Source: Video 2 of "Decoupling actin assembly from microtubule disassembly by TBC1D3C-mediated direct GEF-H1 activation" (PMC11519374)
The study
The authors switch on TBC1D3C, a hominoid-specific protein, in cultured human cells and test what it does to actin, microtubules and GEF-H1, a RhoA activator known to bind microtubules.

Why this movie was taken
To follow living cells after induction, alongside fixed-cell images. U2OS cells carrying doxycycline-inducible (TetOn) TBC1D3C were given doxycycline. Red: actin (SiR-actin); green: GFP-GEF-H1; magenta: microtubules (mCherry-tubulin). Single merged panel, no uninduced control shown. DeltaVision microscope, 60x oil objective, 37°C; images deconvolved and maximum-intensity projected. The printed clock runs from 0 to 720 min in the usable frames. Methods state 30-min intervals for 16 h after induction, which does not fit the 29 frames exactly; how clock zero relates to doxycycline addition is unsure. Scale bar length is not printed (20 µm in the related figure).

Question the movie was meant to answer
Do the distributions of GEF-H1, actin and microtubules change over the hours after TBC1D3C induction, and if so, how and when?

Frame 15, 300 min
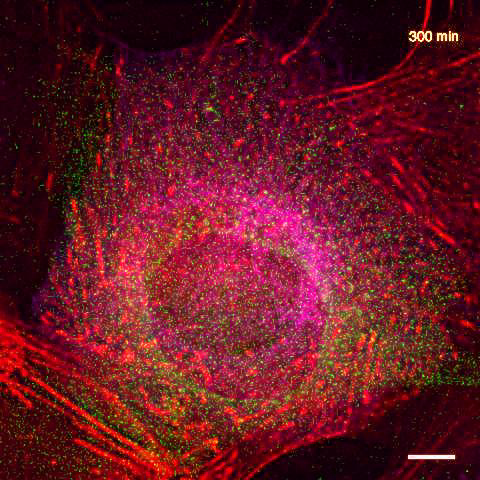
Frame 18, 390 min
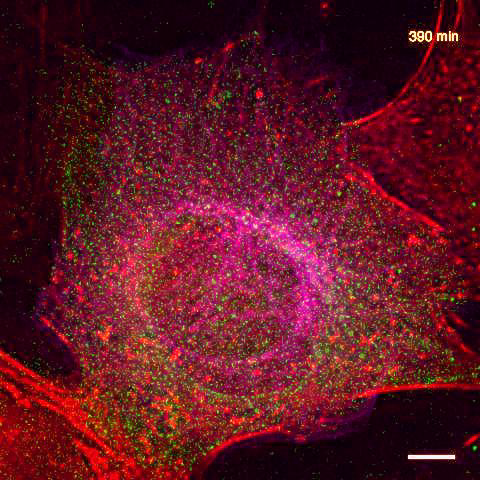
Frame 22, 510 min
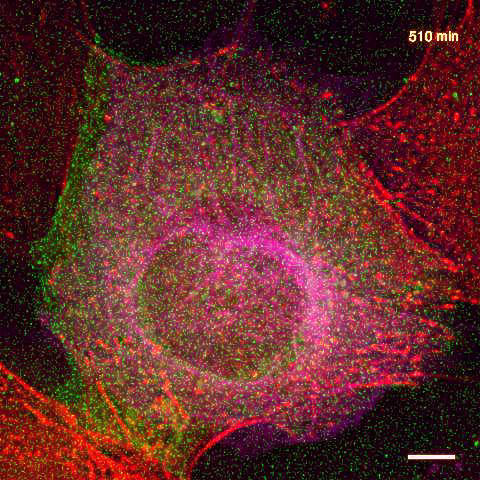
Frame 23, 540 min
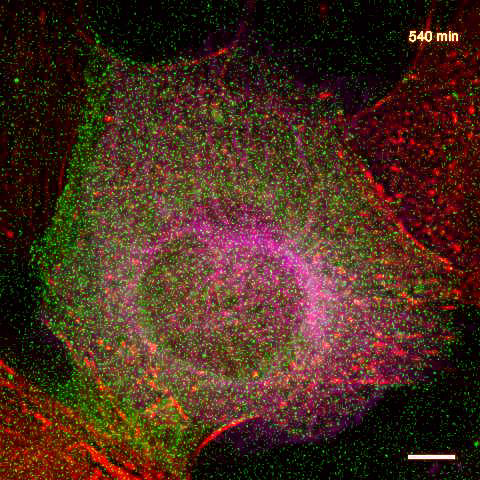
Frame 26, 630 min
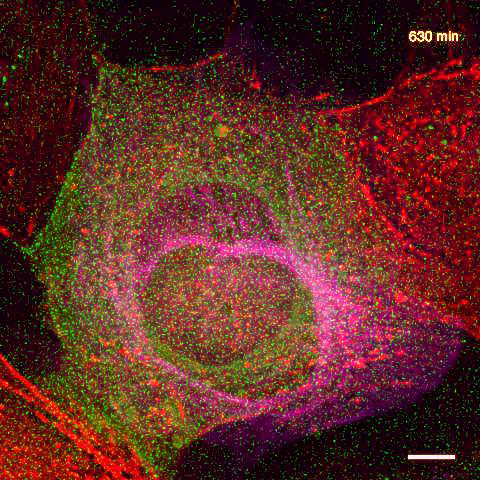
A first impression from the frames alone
A compact GEF-H1 focus appears after the filament tracks vanish and seems to persist for hours. Seen: from about 270 min a small irregular GEF-H1 cluster, elongated or ring-like in some frames, lies between the nucleus and the upper margin. It recurs at nearly the same place to at least 690 min and more weakly at 720, drifting slightly, while the surrounding GEF-H1 is diffuse. No such cluster is clear in the GEF-H1 views up to 240. All this is within one channel, so channel mismatch does not affect it, although some frames repeat a view. Known: TBC1D3 family proteins have been linked to macropinocytosis and endocytic recycling, and overexpressed tagged proteins can aggregate. Inference: GEF-H1 leaving microtubules may partly collect on a vesicle cluster, an endomembrane or an aggregate. The notes do not mention it.

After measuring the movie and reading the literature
A lasting GEF-H1 spot near the cell edge
In the one cell filmed, a bright patch of the Rho-activating protein GEF-H1 appears after its microtubule tracks have faded, shrinks from a streak to a dot over hours, and late in the movie lies at the inner end of a thin actin strand running in from the cell edge; what it is, and whether TBC1D3C causes it, is untested.

GEF-H1 normally rides on microtubules; when released it activates RhoA. The paper says TBC1D3C releases it into a diffuse pool. The first reader noticed a spot that is not diffuse. It could not be tested against an uninduced cell, a second cell, a marker or a z-stack: all four movies show one cell.

The spot itself is real. In the unmerged GEF-H1 file its contrast is 2.0-3.3 in frames 14-26, among the three strongest spots of about 200, against 1.35-1.62 in the same area in frames 1-12. In frames 28-29 it fades to a level that noise reaches once earlier, so there it rests on continuity of place. Later signal pasted into early frames was recovered at 67-100% of sites, so it was not simply hidden by brighter cytoplasm; frame 13 is doubtful. Several frames repeat one acquisition, leaving 11 independent views.

It begins as a streak about 45 px long pointing to the upper edge, becomes a hook, then an irregular patch, and is compact only from about 480 min. The reader's phrase "compact focus" therefore fits only the later half. It follows the last clear tracks (about 180 min, by eye) by roughly 90 min; that is sequence, not cause.

The actin movie adds a lead. At 390 min a stalk and bulb run in from the edge about 10 px from the patch. From 510 min a thin strand leaves a cusp of the edge and ends at the focus in 7 of 8 frames. Against this, no such strand was found in any of frames 14-21, near-best scores occur in frames 9 and 11 before the focus exists, the test was designed after seeing the strand, and actin on the focus is raised in only 2 of 10 views.

I lean to an edge-anchored, actin-bearing fold or process (about 45%), with GEF-H1 gathered there or simply more material there. An endocytic or autophagic body, an aggregate, or debris all remain open, so the reader's proposal can be neither supported nor refuted. Channels are not simultaneous, and the authors concede misalignment and z-drift.

The paper does not discuss the spot, although panel 6D shows this cell. The nearest work opened has a bacterial effector drawing GEF-H1 from microtubules to the plasma membrane (PMC7842960); three likely papers could not be opened. What is left as new is a single-cell observation: real, unreported and unexplained.

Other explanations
All untested for lack of markers. 1. Macropinosome, endosome cluster or autophagic body carrying GEF-H1 (about 22%). For: hook and cup shapes, compaction, inward drift. Against: begins as a long streak; strand at its end late; no lumen resolved. 2. Aggregate or condensate of overexpressed GFP-GEF-H1 (about 15%). For: compact late blob, transfected tag. Against: elongated start, changing shape, falling contrast. 3. Debris taken up or lying on the cell, or autofluorescence (about 12%). For: green debris lies outside the cell at the left in early frames; the signal is mainly in green. Against: streak form and strand; no approach seen, though sampling is sparse. 4. Ordinary actin bundle or adhesion end (about 6%). For: strand ends there. Against: stalk-and-bulb form, size. Noise or repeated frames alone: excluded for frames 14-26.

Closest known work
Nearest opened: PMC7842960, where a bacterial effector that binds GEF-H1 draws it from microtubules to the plasma membrane, with stress fibres. Same: a binding partner, loss from microtubules, GEF-H1 gathering at membrane. Different: whole plasma membrane, fixed HeLa cells. Left as new: one local, hours-long GEF-H1 focus in 1 live cell, of unknown nature. Also opened: PMC4495419, GEF-H1 binding to exocyst subunit Sec5, no live focus; PMC3979746, TBC1D3 at plasma membrane, filaments and puncta, GEF-H1 not imaged. Listing only: PMC5085165, autophagy degrades GEF-H1. Could not be opened: PMC2291429, PMC3422510, PMC2743625, so a closer precedent is possible.

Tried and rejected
A first blob ranking used an eroded cell mask that left out the focus in frames 14-21; replaced by a check. Segmentation found nothing in 27/28 and gave unstable margins. A hand-placed strand test was mixed: top rank in 20, 24-26 and 29, 69-94th percentile in 21-23, at or below the 19th in 17-19; its replacement over all start and end points did not support frame 20. That window and allowance were chosen after seeing the strand, so it is descriptive rather than a blind test. Tubulin ratio at the focus ranged 0.80-1.23 in frames 14-29, not interpreted because the tubulin nucleus is displaced. A ring with a lumen was looked for by eye and is not claimed. Loss of tracks was judged by eye only.

